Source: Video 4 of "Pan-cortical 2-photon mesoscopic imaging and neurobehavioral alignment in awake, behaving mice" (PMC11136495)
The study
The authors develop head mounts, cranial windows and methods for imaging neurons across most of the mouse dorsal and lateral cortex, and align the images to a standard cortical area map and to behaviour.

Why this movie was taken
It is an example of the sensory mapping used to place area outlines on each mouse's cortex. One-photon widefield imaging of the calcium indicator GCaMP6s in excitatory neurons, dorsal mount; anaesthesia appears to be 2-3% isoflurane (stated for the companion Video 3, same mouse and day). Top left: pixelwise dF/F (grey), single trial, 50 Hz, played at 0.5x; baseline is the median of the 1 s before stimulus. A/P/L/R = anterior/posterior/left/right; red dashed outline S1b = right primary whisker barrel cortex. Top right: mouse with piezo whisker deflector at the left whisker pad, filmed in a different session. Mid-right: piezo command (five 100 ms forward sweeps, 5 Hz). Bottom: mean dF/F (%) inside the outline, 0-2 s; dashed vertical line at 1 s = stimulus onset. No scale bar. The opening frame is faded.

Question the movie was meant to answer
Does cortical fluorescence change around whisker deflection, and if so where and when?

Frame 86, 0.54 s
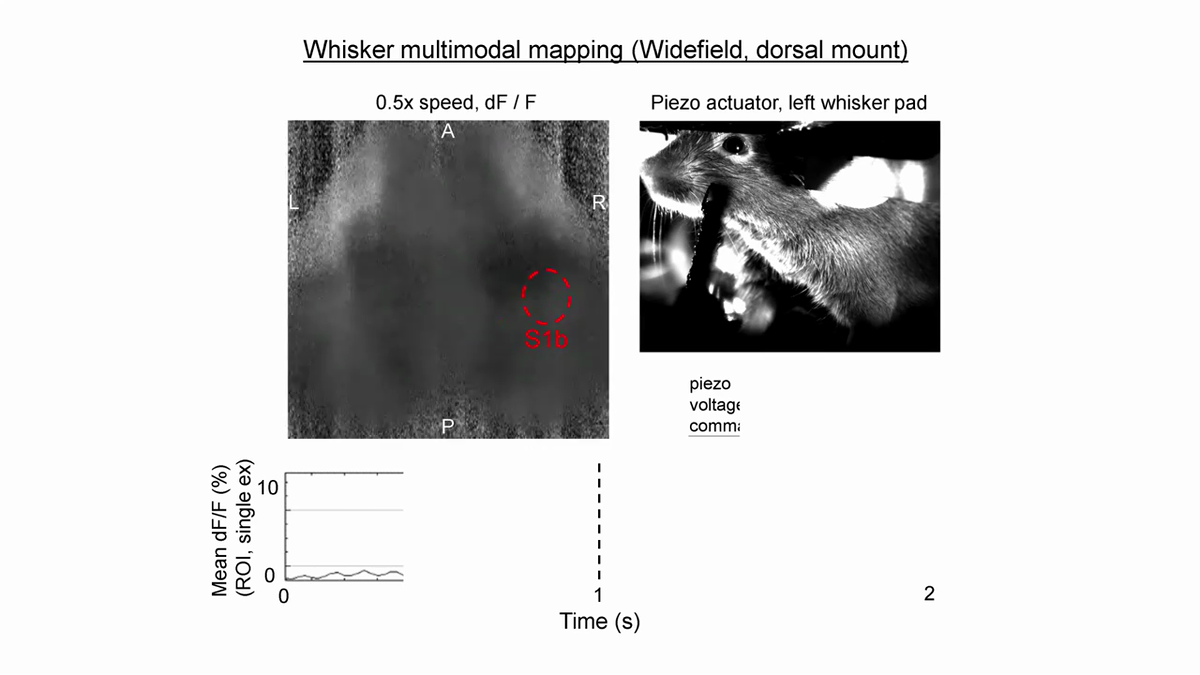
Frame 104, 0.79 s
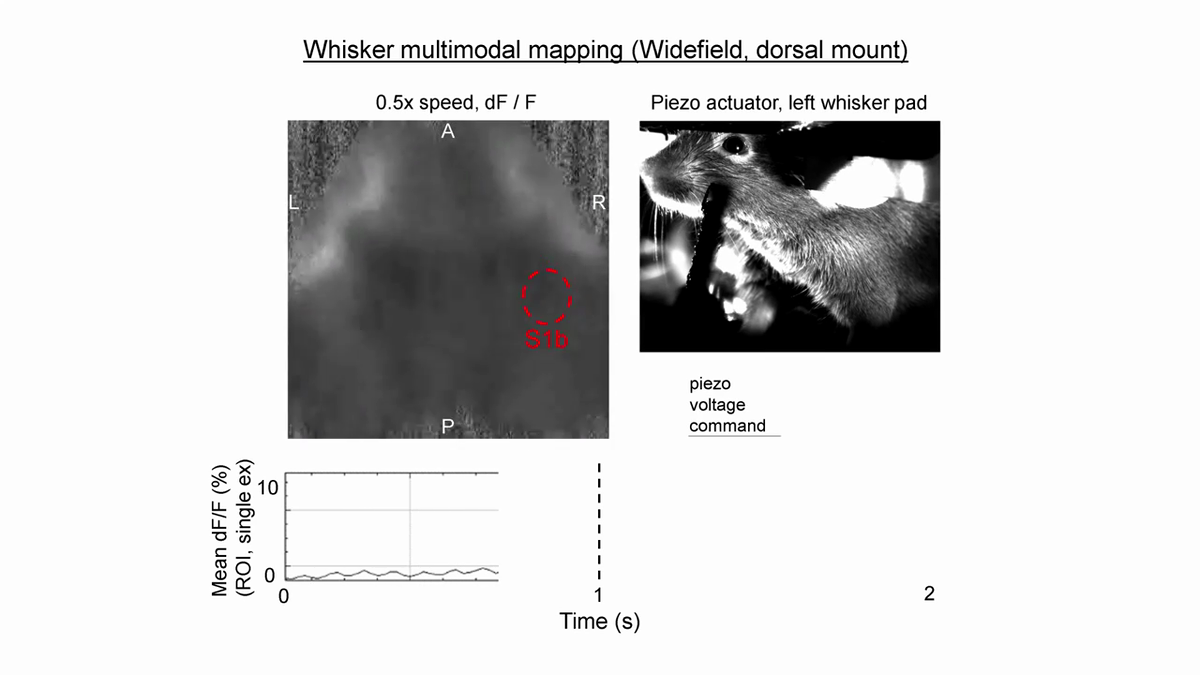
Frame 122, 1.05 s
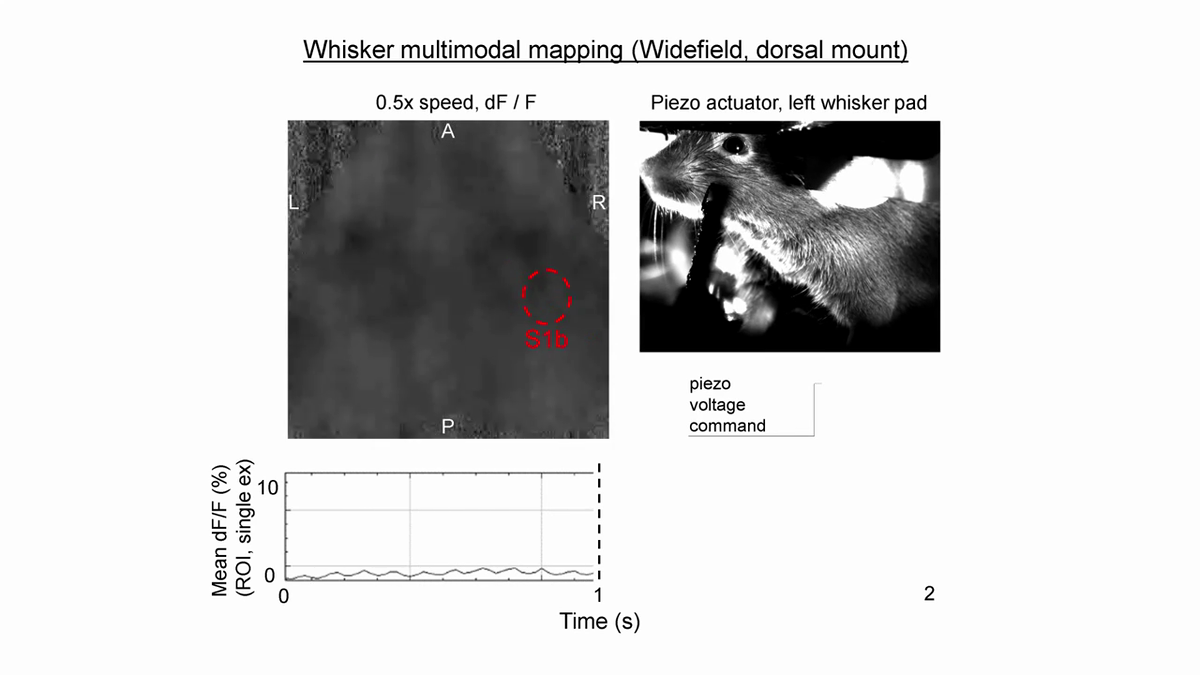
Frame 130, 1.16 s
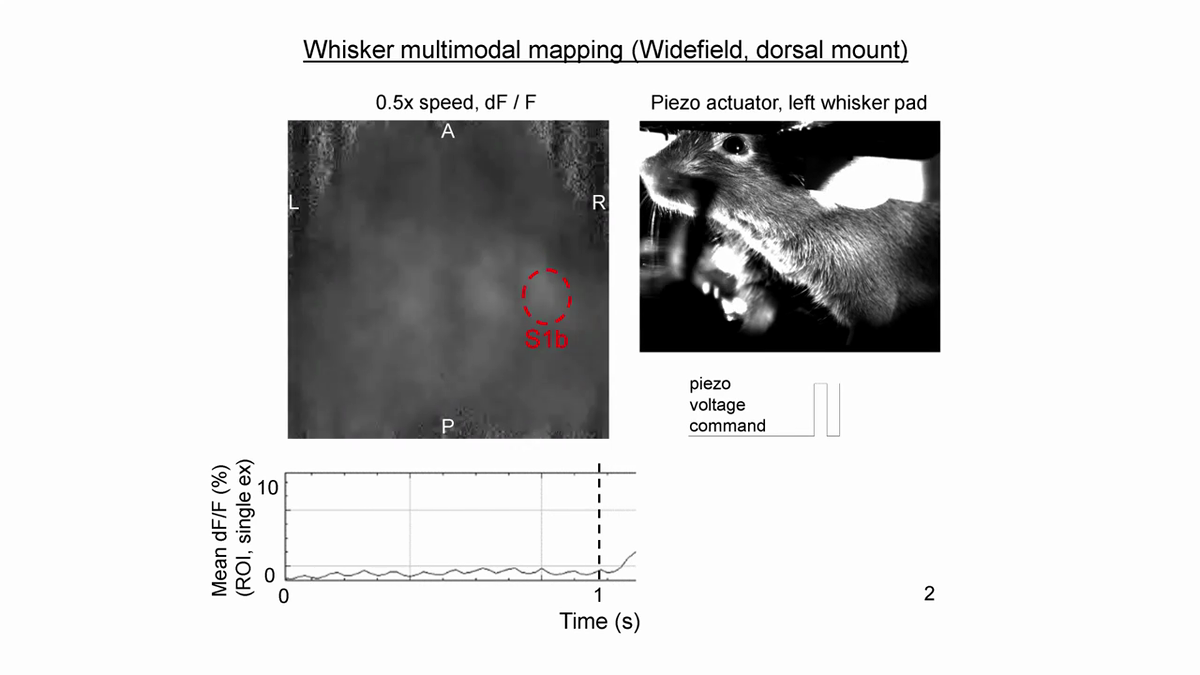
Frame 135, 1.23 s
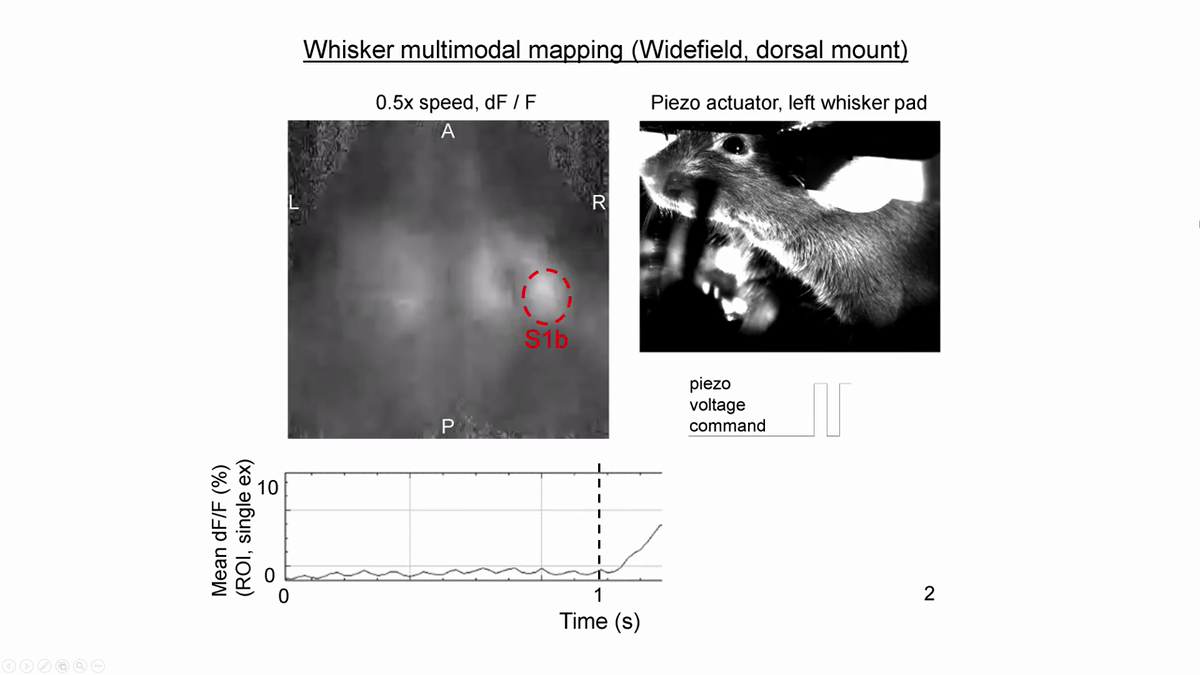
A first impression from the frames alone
The paired patches that pulse dark before the stimulus lie about where the paired bilateral foci later light up. Frames: before onset, paired dark patches deepen and lighten with the ripple, clearest around 0.57-0.68 s, with smaller spots at 1.05 s. After onset, the right medial arc and the left focus appear at about the same places relative to S1b and the midline. The notes treat the pulsing as vascular and the later foci as recruitment, and never link them. Inference: one territory may carry both. It could be a bilateral network node, such as limb or trunk somatosensory cortex, that sits in a low or rhythmic state and is then released. It could instead be tissue under large vessels, where blood strongly modulates the signal. If vascular, the mirrored left focus may be partly haemodynamic and not callosal.

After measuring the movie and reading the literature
Pre-stimulus brain flicker is probably the heartbeat
In one trial from one mouse, two mirror-image patches of cortex flickered about 11 times a second before the whiskers were moved, probably with the heartbeat, and they only partly overlap, and lie in front of, the paired spots that later respond to the touch.

The tests that would settle the cause cannot be run: there is no heart recording, blood-reflectance channel, registered vessel map or second trial. Every map here is one trial in one mouse.

The first reader proposed that paired patches pulsing before whisker stimulation are the same tissue that later lights up on both sides, and so may be one network node or vessel-rich tissue.

The pulsing is seen. It runs at about 10.5-11 Hz, both in the pixels and in the authors' own plotted trace. Its map is symmetric (rho 0.85) and similar in both halves of the baseline and after the stimulus (0.86 and 0.81).

The co-location is loose. In both hemispheres the strongest pulsing is centred about 8 of 78 grid pixels in front of the evoked focus. The strongest fifths overlap by 28% on the left and 38% on the right, but 43% and 25% of shifted maps do as well. Sliding the pulsing map backwards improves the match, from 0.49 to 0.75 locally. Against this reading, the local correlation at zero shift is still positive on both sides (0.37 and 0.53), and the front of the right arc does pulse strongly. The two patterns are neighbours that partly overlap; they are not shown to be one territory. Compression may have biased the pulsing map forwards.

The likely cause, inferred, is the heartbeat seen through uncorrected fluorescence. The cycle is nearly regular, almost in phase across cortex, and continues after onset, unlike a rhythm released by touch. Two movies of one other mouse show a rate of 8.4-9.0 Hz. Against it, amplitude falls about 40% within the baseline, the rate is fast for the stated anaesthesia, and Video 3, same mouse, shows no such peak, though its display is near the floor.

The paired foci look mainly neural at onset. Left focus, right arc and barrel cortex brighten in the same 20 ms frame. Blood responses are slower and usually darken the signal (established knowledge). Blood could still shape the left focus's decay.

What drives the left focus is untested. The paper's awake averages show paired medial foci after sound as well as a left focus after whisker deflection, which favours piezo noise or a twitch; the anaesthetised side-mount sound average shows only a weak medial patch, which does not.

The paper plots the foci, warns generally of blood contamination, and I found nothing on the pulsing. Blood artefacts in such imaging are well known. What is left as new is a descriptive offset in one trial.

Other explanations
A. Bilateral network node in a rhythmic state, then released: about 4%. For: both maps symmetric and neighbouring, positive local correlation, ripple amplitude not constant in the baseline. Against: anterior offset in 2 of 2 hemispheres, overlap not better than shifted maps, ripple persists after onset, small phase lag.
B. Left focus partly haemodynamic under large vessels: about 5% for its onset, 15-20% for shaping its later decay (125 to 57 grey levels). Against for onset: same-frame rise, positive sign; its core is not a ripple maximum. A registered vessel overlay could not be run.
C. Codec or display artefact creates the ripple: about 5%. Against: ripple in the authors' plotted trace. It could still shape the map.
D. Respiration harmonic, lamp flicker, camera beat or motion: about 10%. For: not excluded without a reference channel. Against: uneven in dF/F and symmetric; different rate in the other mouse.
E. Cause of the foci: piezo sound or body twitch, versus interhemispheric or thalamic spread; cannot tell. For sound: paired medial foci in Fig. 2b's tone-cloud average, labelled awake. Against: under 1.5% isoflurane, Fig. 3b's tone-cloud average shows only a weak medial patch.

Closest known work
Nearest: PMC8608657 (passages read): GCaMP wavelengths overlap haemoglobin absorption, and vessel-patterned artefact components are removed by PCA/ICA. Same artefact class; the passages I read give no heartbeat-band map and no comparison with whisker foci. PMC12119086 (passages read): calls widefield haemodynamic responses a widely recognised confound and measures them with GFP; no heartbeat passage found. PMC6814845 (passages read): limb stimulation gives a contralateral then ipsilateral primary somatosensory response within tens of ms by voltage dye; same kind of bilateral response, different stimulus and indicator. PMC13326863 (passages read): sounds trigger whole-body twitches in mice; supports rival E. PMC11177117 (passages read): whisker puffs mapped at 0.1 s for calcium and 1.7 s for haemoglobin; supports the timing argument. PMC11136495 (opened, source) plots the foci. Left as new: only the descriptive offset between ripple and evoked maps, in one trial.

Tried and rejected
Video 3 as a repeat: ripple-map rho with Video 4 is 0.23 before and -0.12 after onset, but its baseline display is near the floor; counts neither way. Video 7: ripple vs evoked rho 0.73, which favours co-location, but ripple also follows displayed raw brightness at 0.73; normalised it is 0.65 with an unknown offset; not accepted as support, but not evidence against. Whole-cortex rho 0.42 alone: 25% of shifts match it. 'Unchanged by the stimulus' in my first draft was too strong: map similar, amplitude varies by site and falls within baseline. Weak posterior ripple as biology: rejected because of codec steps. Could not be run: vessel overlay, reflectance correction, ECG, across-trial test.

